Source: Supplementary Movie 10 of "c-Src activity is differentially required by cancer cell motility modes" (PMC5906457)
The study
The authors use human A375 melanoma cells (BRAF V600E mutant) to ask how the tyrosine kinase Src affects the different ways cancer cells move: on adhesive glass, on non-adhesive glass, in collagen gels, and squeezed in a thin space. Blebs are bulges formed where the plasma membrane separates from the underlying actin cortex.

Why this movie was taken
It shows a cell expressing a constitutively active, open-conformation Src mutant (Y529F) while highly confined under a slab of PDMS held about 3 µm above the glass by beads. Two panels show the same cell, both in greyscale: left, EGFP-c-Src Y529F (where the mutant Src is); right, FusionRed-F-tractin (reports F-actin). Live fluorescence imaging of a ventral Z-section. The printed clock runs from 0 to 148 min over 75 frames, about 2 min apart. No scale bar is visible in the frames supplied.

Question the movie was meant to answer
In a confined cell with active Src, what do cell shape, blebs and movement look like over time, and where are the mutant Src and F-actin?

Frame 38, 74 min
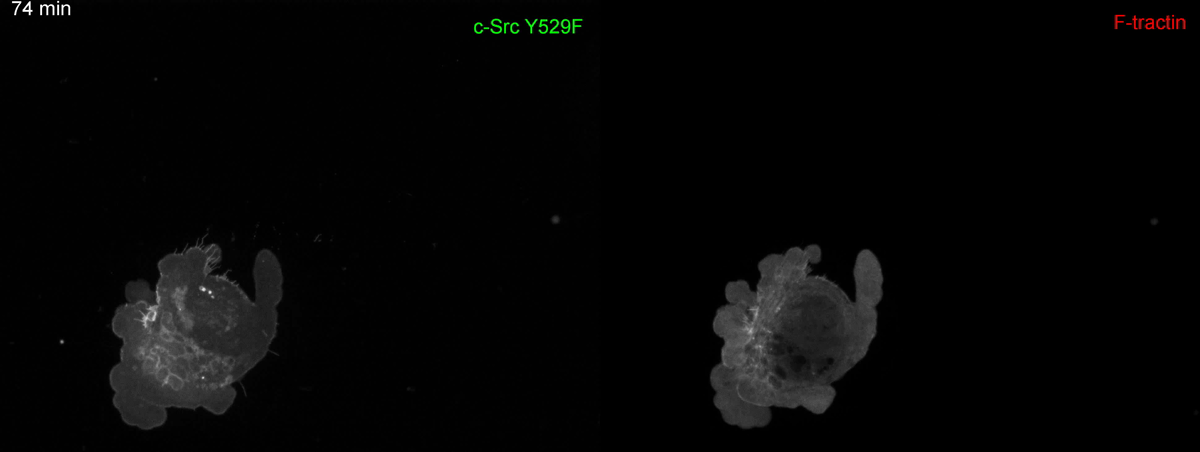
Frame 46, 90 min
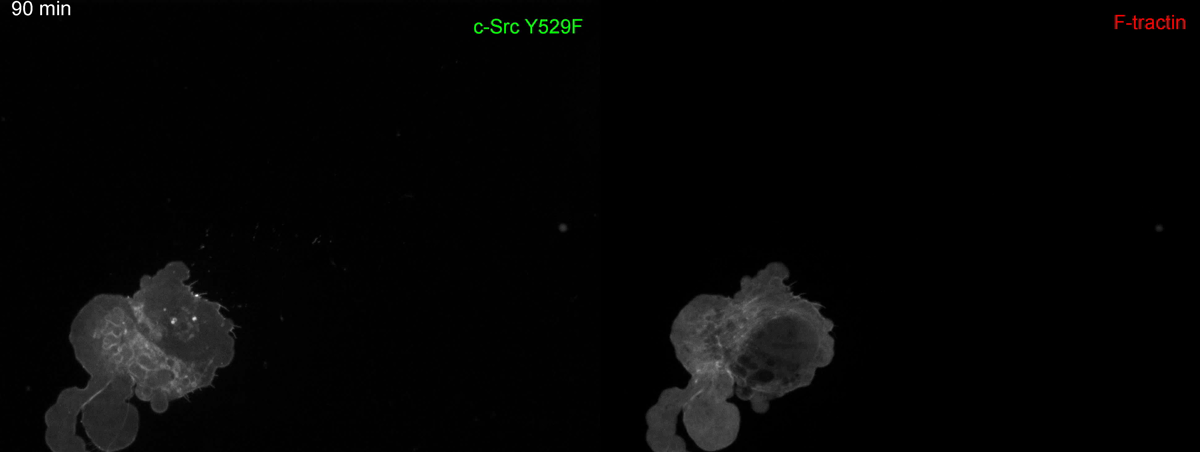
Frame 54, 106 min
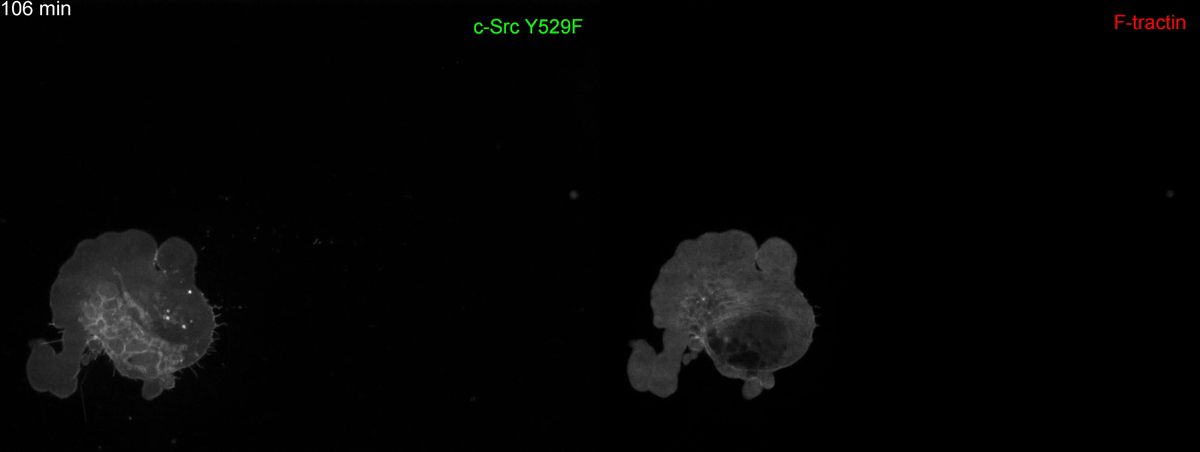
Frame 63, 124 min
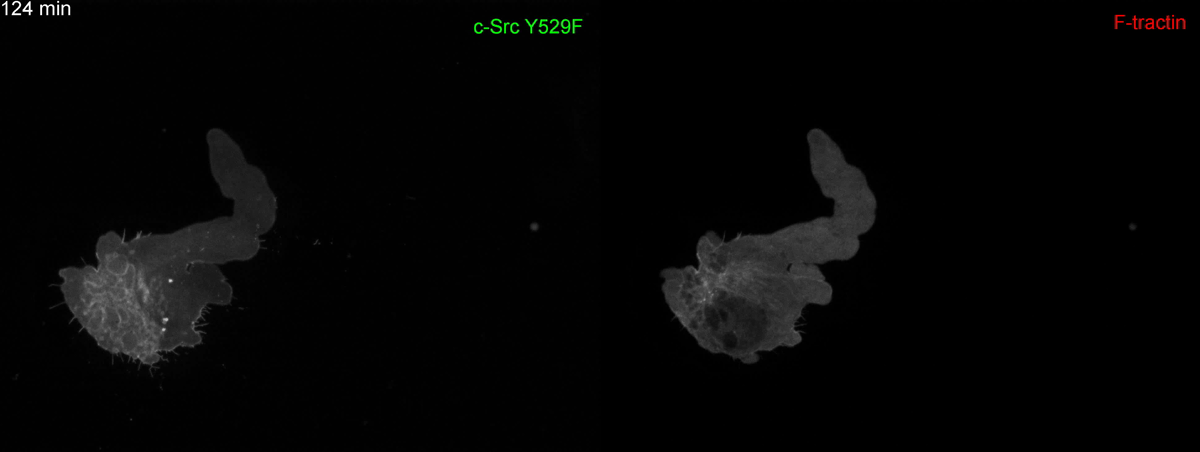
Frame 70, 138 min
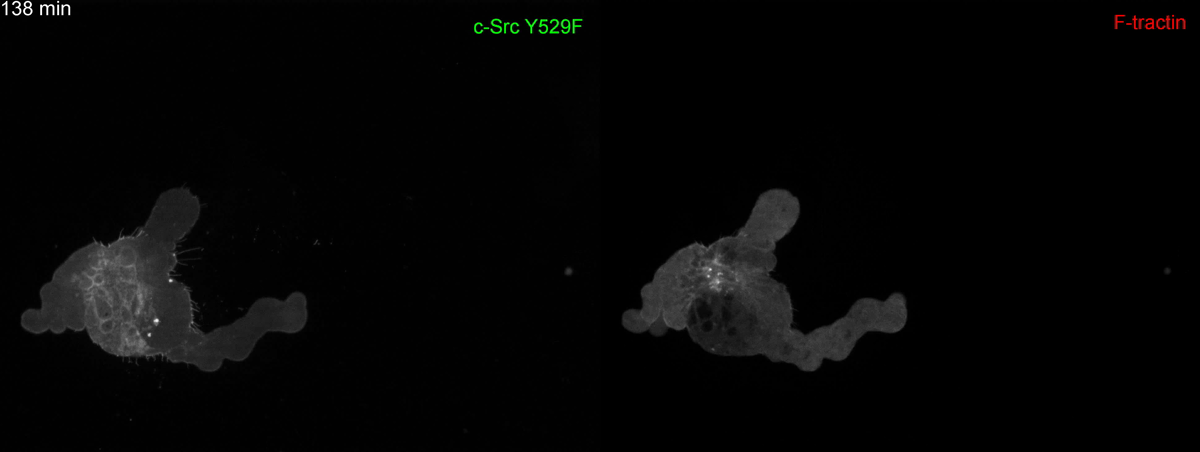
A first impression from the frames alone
The cell's interior appears to turn clockwise by roughly a quarter turn while blebs fire in all directions. Seen in the frames: several internal structures change angle in the same sense. The border of the Src mesh over the nucleus runs nearly horizontally at 54-62 min, with the mesh below. It is diagonal at 80-108 min, with the mesh at lower left, and steep by about 124-148 min, with the mesh at left. F-tractin bundles stand upright left of the nucleus at 70 min, lean diagonally at 76-80 min, arch horizontally over it at 100-118 min and slope down to the right by 126-142 min. The F-tractin puncta cluster shifts from below the nucleus, to its left, to above-left. Inference: nucleus, organelles and actin bundles turn together as a slow internal unit, largely decoupled from minute-scale blebbing. Nuclear rotation is known in adherent cells. The earlier notes describe each structure separately but not the shared rotation. The nucleus has no clear landmark here, so rotation of the nucleus itself is not shown.

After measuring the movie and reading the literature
Squeezed cell's inner contents shift clockwise
In one squeezed melanoma cell with overactive Src, the actin-rich patch and membrane compartments beside the nucleus shifted clockwise around it by very roughly a quarter turn in about 80 minutes, but the parts did not turn in step, one kind of measurement disagreed, and the nucleus was not shown to turn.

In this one confined, Src-active cell, a clockwise shift of internal structures is present, but turning as one unit with the nucleus is not established. The decisive tests, a nuclear label, a centrosome marker and perturbation, are absent from the deposited movies, and the one proxy for nuclear turning came out against it: faint texture over the nucleus stays near horizontal through frames 34-61. That texture is weak and may belong to overlying cortex.

What is seen: between frames 36 and 74 the F-tractin cluster moves from 194 to 97 degrees about the nuclear centre, and the dark compartments and Src mesh shift the same way by roughly 65-85 degrees. Because nuclear displacement can fake such angles, I measured lines joining pairs of compartments. In 5 of 5 windows after frame 36, most pairs (66-93%) turn clockwise, summing to about 78 degrees; a point fit gives 47. Three of three registrations agree. The field does not rotate and no frames repeat.

What speaks against it: a broader registration test is clockwise in only 6 of 12 settings. Of 16 long compartment tracks, 10 move clockwise, 3 the other way and 3 not at all. The cluster jumps in frames 29-36, when compartment pairs do not turn, and does most of its turning by frame 60, whereas pairs turn fastest after frame 68. An opposite swing in the first hour is tentative: 10 of 12 settings and the cluster. The bright Src puncta are partly fixed to the glass, so their large swing is mostly the nucleus passing them.

The best reading is repositioning of the organelle and actin mass around an eccentric, moving nucleus, with some local turning; remodelling is a serious rival. Force from blebs is inference.

Of three other scorable movies, one (S12, also Y529F) shows a related event in which the nucleus plainly moves round the cell body. The wild-type and kinase-dead cells look steadier, but their measured axes also make excursions, so no dependence on Src can be claimed.

The paper's passages read, its legends and Figs 5 and 6 report no internal angles; Fig. 7, a drug condition, was not opened. The nearest paper opened shows coherent clockwise rotation of nucleus and cytoplasm in adherent Caco-2 cells at about 50 degrees per hour. What remains new is only the setting, a confined blebbing cell, in a single example.

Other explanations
1. Remodelling that mimics rotation (compartments appear, grow, merge; cluster redistributes), about 25%. FOR: few long tracks, 6 of 16 not clockwise; cluster moves in f29-36 when pairs do not; compartments grow. AGAINST: pair orientations clockwise in 5 of 5 windows after f36.
2. Rigid rotation of nucleus plus organelles as one unit (first reader's inference), about 15%. FOR: same sign of several structures; 3 of 3 registrations in a check. AGAINST: 6 of 12; unequal timing; nuclear texture steady, though that texture is weak and may be overlying cortex.
3. Parallax past glass-fixed structures: near certain for much of the puncta swing, about 4% for the whole.
4. Image rotation, splicing or drift: below 1%.
5. Intrinsic chiral torque as in Caco-2: below 5%; swings of both senses in S12 and, tentatively, here.

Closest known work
NEAREST, passages opened: PMC12387757 (eLife 2025). In isolated adherent Caco-2 cells the nucleus rotates with the cytoplasm, always clockwise from above, about 50 deg/h, actomyosin-driven; it also cites nuclear rotation in fibroblasts (HFF), zebrafish melanophores and MDCK cells. Same: internal contents turn, at a comparable rate. Different: adherent, one-directional, nuclear texture tracked. Left as new: only the setting (one confined, blebbing cell), without proof that the nucleus turns.
PMC4522647 (eLife 2015, passages opened): confined A375 leader blebs; no report of rotation found by searching 'rotat'.
PMC3972233 (abstract only): oscillating nuclei in patterned glioma cells; translation.
PMC8253594, PMC9053814 (abstract only): leader-bleb mechanics and analysis.
Ten searches gave no report of internal rotation in confined blebbing cells; older nuclear-rotation papers did not come up, so this is weak evidence of absence.

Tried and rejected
- Cumulative registration as main measure: sense and size depend on window and step; 6 of 12 settings clockwise for f35-75.
- Gap-4 and gap-8 registration over +/-90 deg: noisy, both signs, spurious peaks.
- Structure-tensor bundle orientation in a ring: coherence too low.
- Src puncta as rotation markers: partly fixed to the glass.
- Body-centred mesh axis in the main movie: 231 to 163 deg overall but with outliers (355, 78) and small offsets, because blebs pull the body centroid.
- First multi-movie run returned nothing; redone in checks.

